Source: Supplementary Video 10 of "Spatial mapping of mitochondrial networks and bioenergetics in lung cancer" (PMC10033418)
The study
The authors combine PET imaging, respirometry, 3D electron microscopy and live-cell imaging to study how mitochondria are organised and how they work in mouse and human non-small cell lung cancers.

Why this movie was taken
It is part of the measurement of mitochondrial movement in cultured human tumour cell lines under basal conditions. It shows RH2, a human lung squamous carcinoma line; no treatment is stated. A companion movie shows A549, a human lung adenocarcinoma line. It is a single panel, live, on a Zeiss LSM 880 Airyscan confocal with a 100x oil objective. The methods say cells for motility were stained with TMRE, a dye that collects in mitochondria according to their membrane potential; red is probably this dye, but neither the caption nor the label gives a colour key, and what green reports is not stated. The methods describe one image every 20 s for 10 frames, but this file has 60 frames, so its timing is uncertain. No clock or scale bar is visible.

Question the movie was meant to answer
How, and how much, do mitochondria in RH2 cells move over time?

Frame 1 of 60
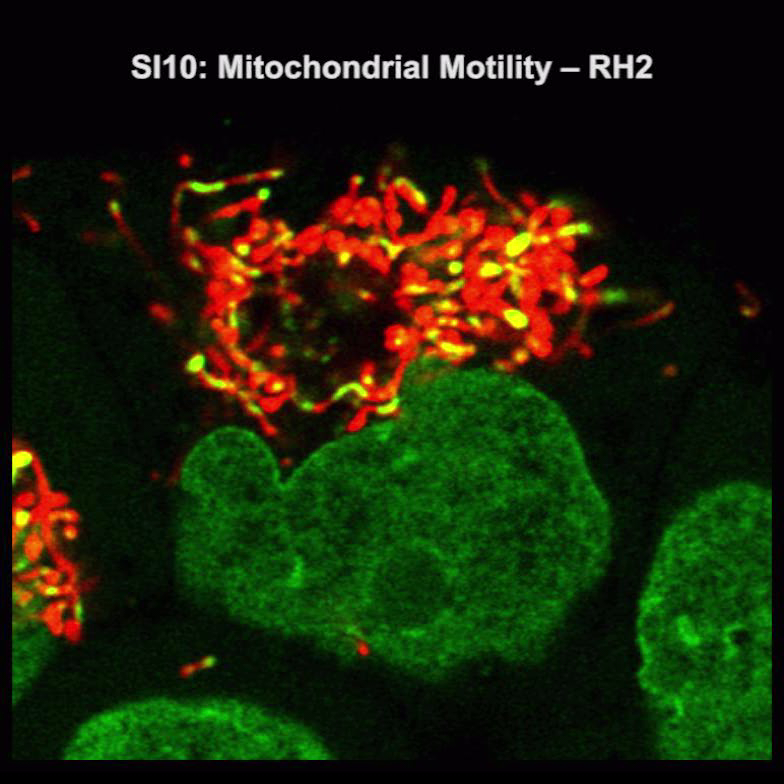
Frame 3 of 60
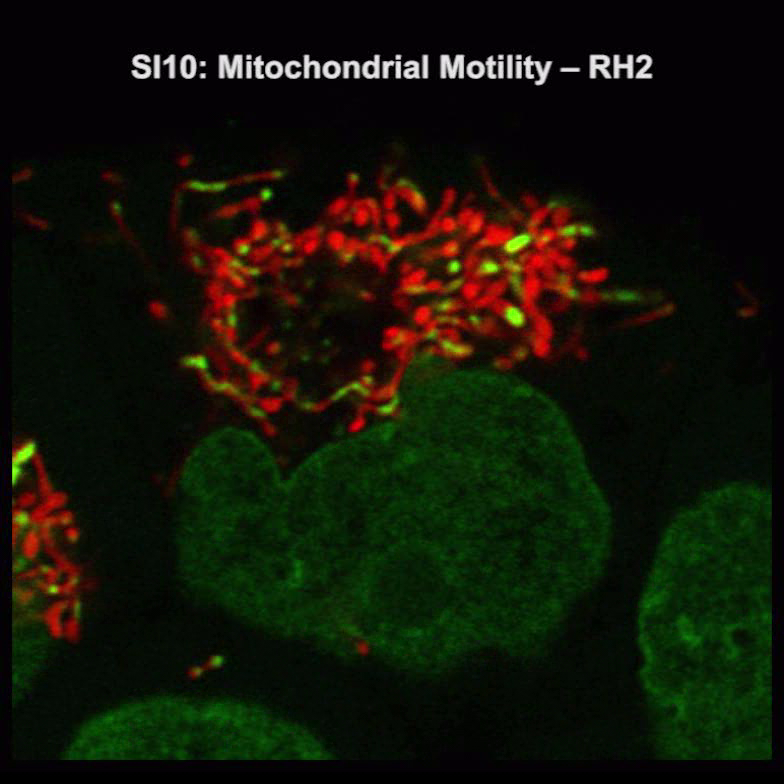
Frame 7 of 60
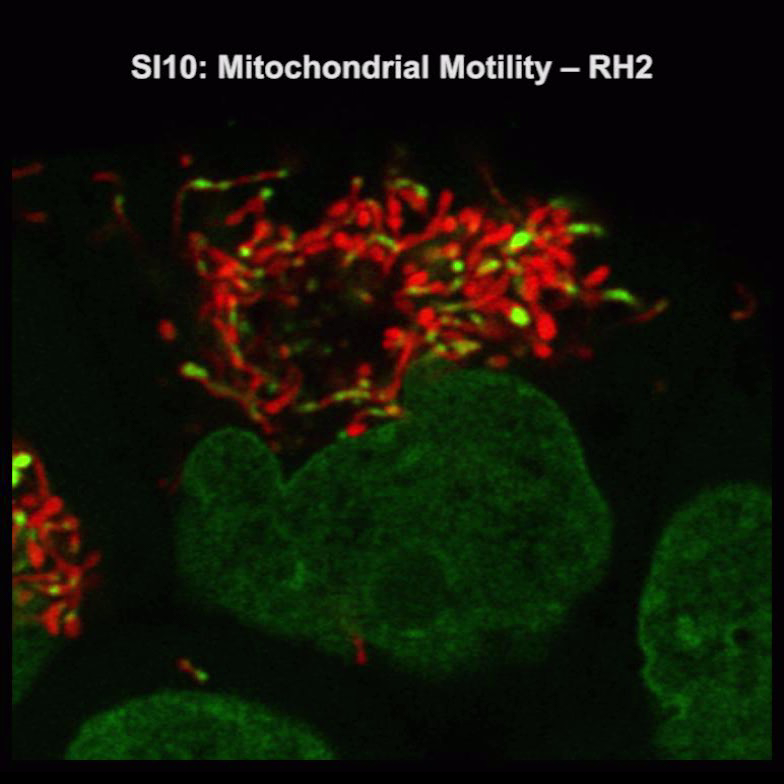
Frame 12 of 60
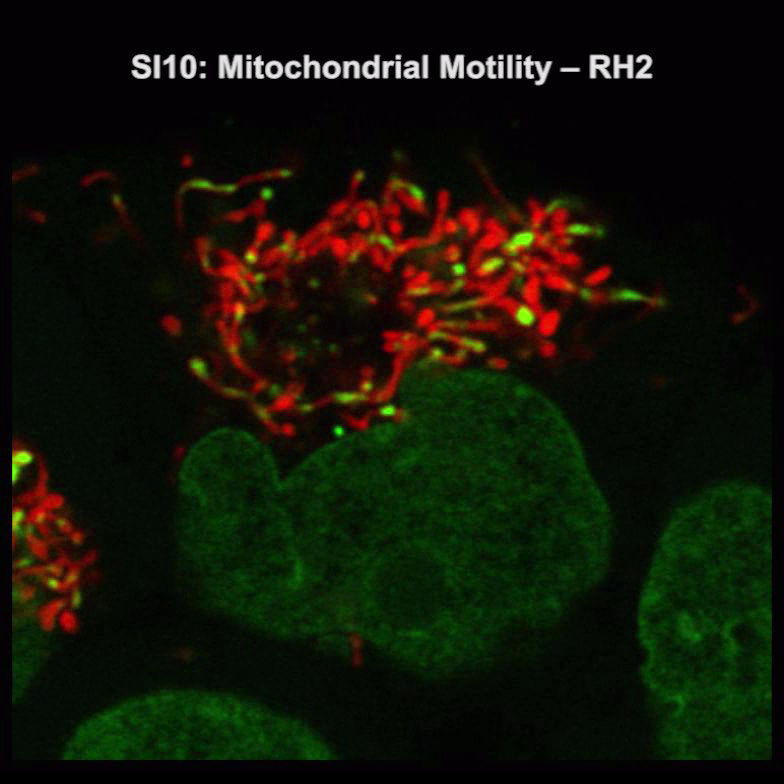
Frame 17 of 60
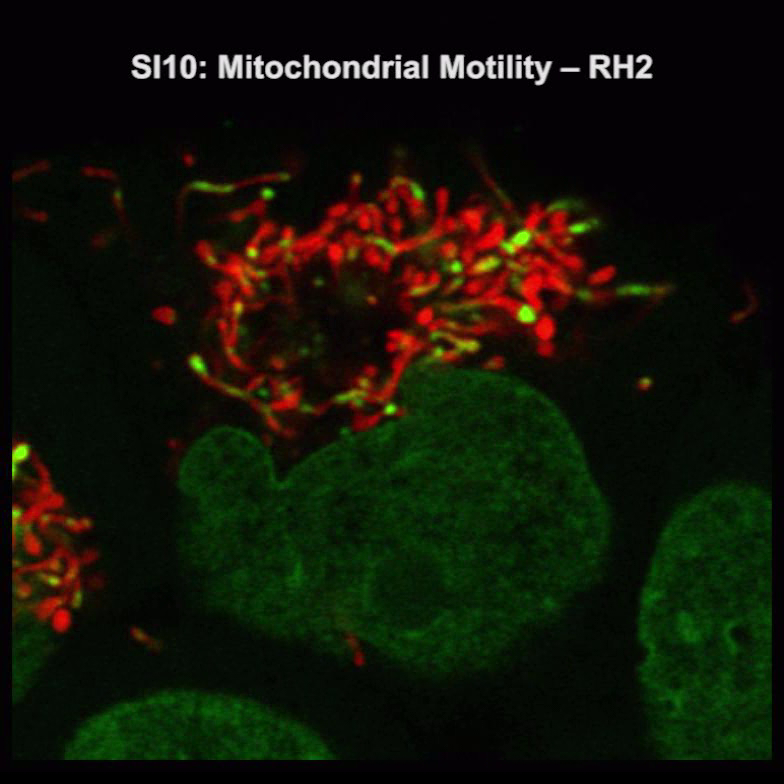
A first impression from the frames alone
Lasting, partly complementary segments of the two signals along what look like single mitochondria. Seen: segments bright in the second signal often look poor in the probable TMRE signal, and many keep this identity while the tubule bends. Known: a continuous inner membrane and matrix would tend to even out potential and soluble contents, so lasting segments suggest internal compartments or chains of separate organelles end to end. Inference: potential could differ between cristae domains or tethered organelles. Energy transfer or competition between two mitochondrial dyes could also make strong TMRE regions look weak in the other signal.

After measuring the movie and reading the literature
Green mitochondrial segments are probably mitochondrial DNA
Green stretches inside the mitochondria of this lung cancer cell, some of them long-lasting, are probably stained mitochondrial DNA sitting in tubules whose voltage-dye signal runs on through them.

The deciding tests, single-dye controls, mtDNA-free cells, an anti-DNA stain or FCCP, cannot be run on this file, so what green reports is inferred. What follows counts one main RH2 cell (with parts of neighbours) and one A549 cell.

Green segments on red mitochondria are real. In RH2, 351 of 356 green object counts lie on red, and 99% of green pixels do, against 66% after displacement. Some last: the outer tubule keeps a green stretch in place while it bends, though it shortens. But only 18 of 38 objects could be followed for 20 frames or more, and 7 to the end.

Exclusion between the signals is not the rule. Red runs through the green stretch of the outer tubule: in the 18 of 58 frames with a clean trace, none falls below 0.8 of its neighbour (median 1.37, or 1.06 after an assumed leak). Pixel correlation is near zero. The measurement does detect simulated exclusion. Against this, red is on average about 8% lower in RH2 green objects, about 18% in elongated ones, and 100 against 110 for displaced green still on mitochondria. A mild local dip may be real, or may come from compression noise at bright green spots and a channel offset of about 3 px.

DNA is the best explanation. Green fills 5 of 5 nuclei in the two movies, with a chromatin-like pattern in RH2. In A549 it also marks compact bodies in swollen red bulbs, matching the published clustered nucleoids of that line (PMC7993880). SYBR Gold gives such staining in live cells. Lasting DNA needs no voltage boundary. A549 also speaks against quenching by TMRE, since green is brightest where red is bright. Two mitochondrial dyes would not give green nuclei, and NAO or MitoTracker Green colocalise with TMRE. Against DNA: no dye is named, RH2 objects are long, some green dots are isolated, and mitochondrial green fades faster than nuclear green in RH2.

The source paper uses these videos only for displacement and does not mention nucleoids.

One lead remains: 96 of 264 RH2 object counts are elongated, against 2 of 127 in A549, and 9 of 18 lasting tracks against 0 of 11. With one main cell per line and an unnamed dye, this may be a cell-line difference in mtDNA arrangement, tubule width or dye effect. It is at most a new example of known nucleoid clustering.

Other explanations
1. Lasting potential differences between cristae domains or tethered organelles, read by two mitochondrial dyes: about 5%. For: some segments last; red dips about 8% (18% in elongated objects). Against: no dip on the outer tubule in 18 of 18 clean frames; NAO and MitoTracker Green colocalise with TMRE (PMC6856616); does not explain 5 of 5 green nuclei. A mild potential drop at DNA-containing stretches is not excluded.
2. TMRE quenching green (energy transfer or competition) as main cause: about 4%. For: the RH2 dip. Against: A549 green is brightest in bright red bulbs; mitochondrial green falls as red falls in both movies (RH2 red 7.11 to 6.31, A549 red 7.51 to 5.71; green 6.42 to 5.41 and 8.63 to 6.19), though focus or bleaching confounds this. A minor contribution is not excluded.
3. Misregistration and compression contributing to apparent colour separation: about 60% as contributor (a check grid; about 3 px shift). Cannot create lasting green segments.
4. Hoechst or another DNA dye shown in green: a version of the best explanation, included in its 85%.
5. Other labels (RNA dye, protein tag, autofluorescence, lysosomes): about 6% for segments; likelier for isolated green dots.

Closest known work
Nearest: PMC7993880 (opened in part). Same: A549 with clustered nucleoids in enlarged mitochondria in ordinary culture, as in the companion movie; TMRM/GFP about 20% lower in bulbs but maintained. Differs: RH2 not found in the passages read. Left as possibly new: only elongated DNA-like tracts in RH2.
PMC6143240 (opened in part): SYBR Gold, bright live nucleoids over weak nuclei, HeLa/A549. Differs: dots, not long segments.
PMC6712041 (opened in part): PicoGreen nucleoids occupy gaps between cristae groups in HeLa; could explain a mild TMRE dip. Differs: gaps of several hundred nm.
PMC6856616 (opened in part): cristae of one mitochondrion differ in potential; NAO and MTG colocalise with TMRE. Differs: finer scale, no alternation.
PMC7478960, PMC8610998, PMC5595809: search openings only; nucleoid movement and spacing.

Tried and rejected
Displaced object/flank null: biased because displaced objects leave mitochondria; replaced by an on-mitochondria comparison, which shows a small dip against my reading. First outer-tubule traces jumped to neighbours; only 18 of 58 frames passed a shape-only check. White title text cannot test chroma registration. Rates and physical sizes not attempted: no clock or scale bar. Searches for elongated nucleoids in squamous cells and PicoGreen/TMRM quenching found no direct match.

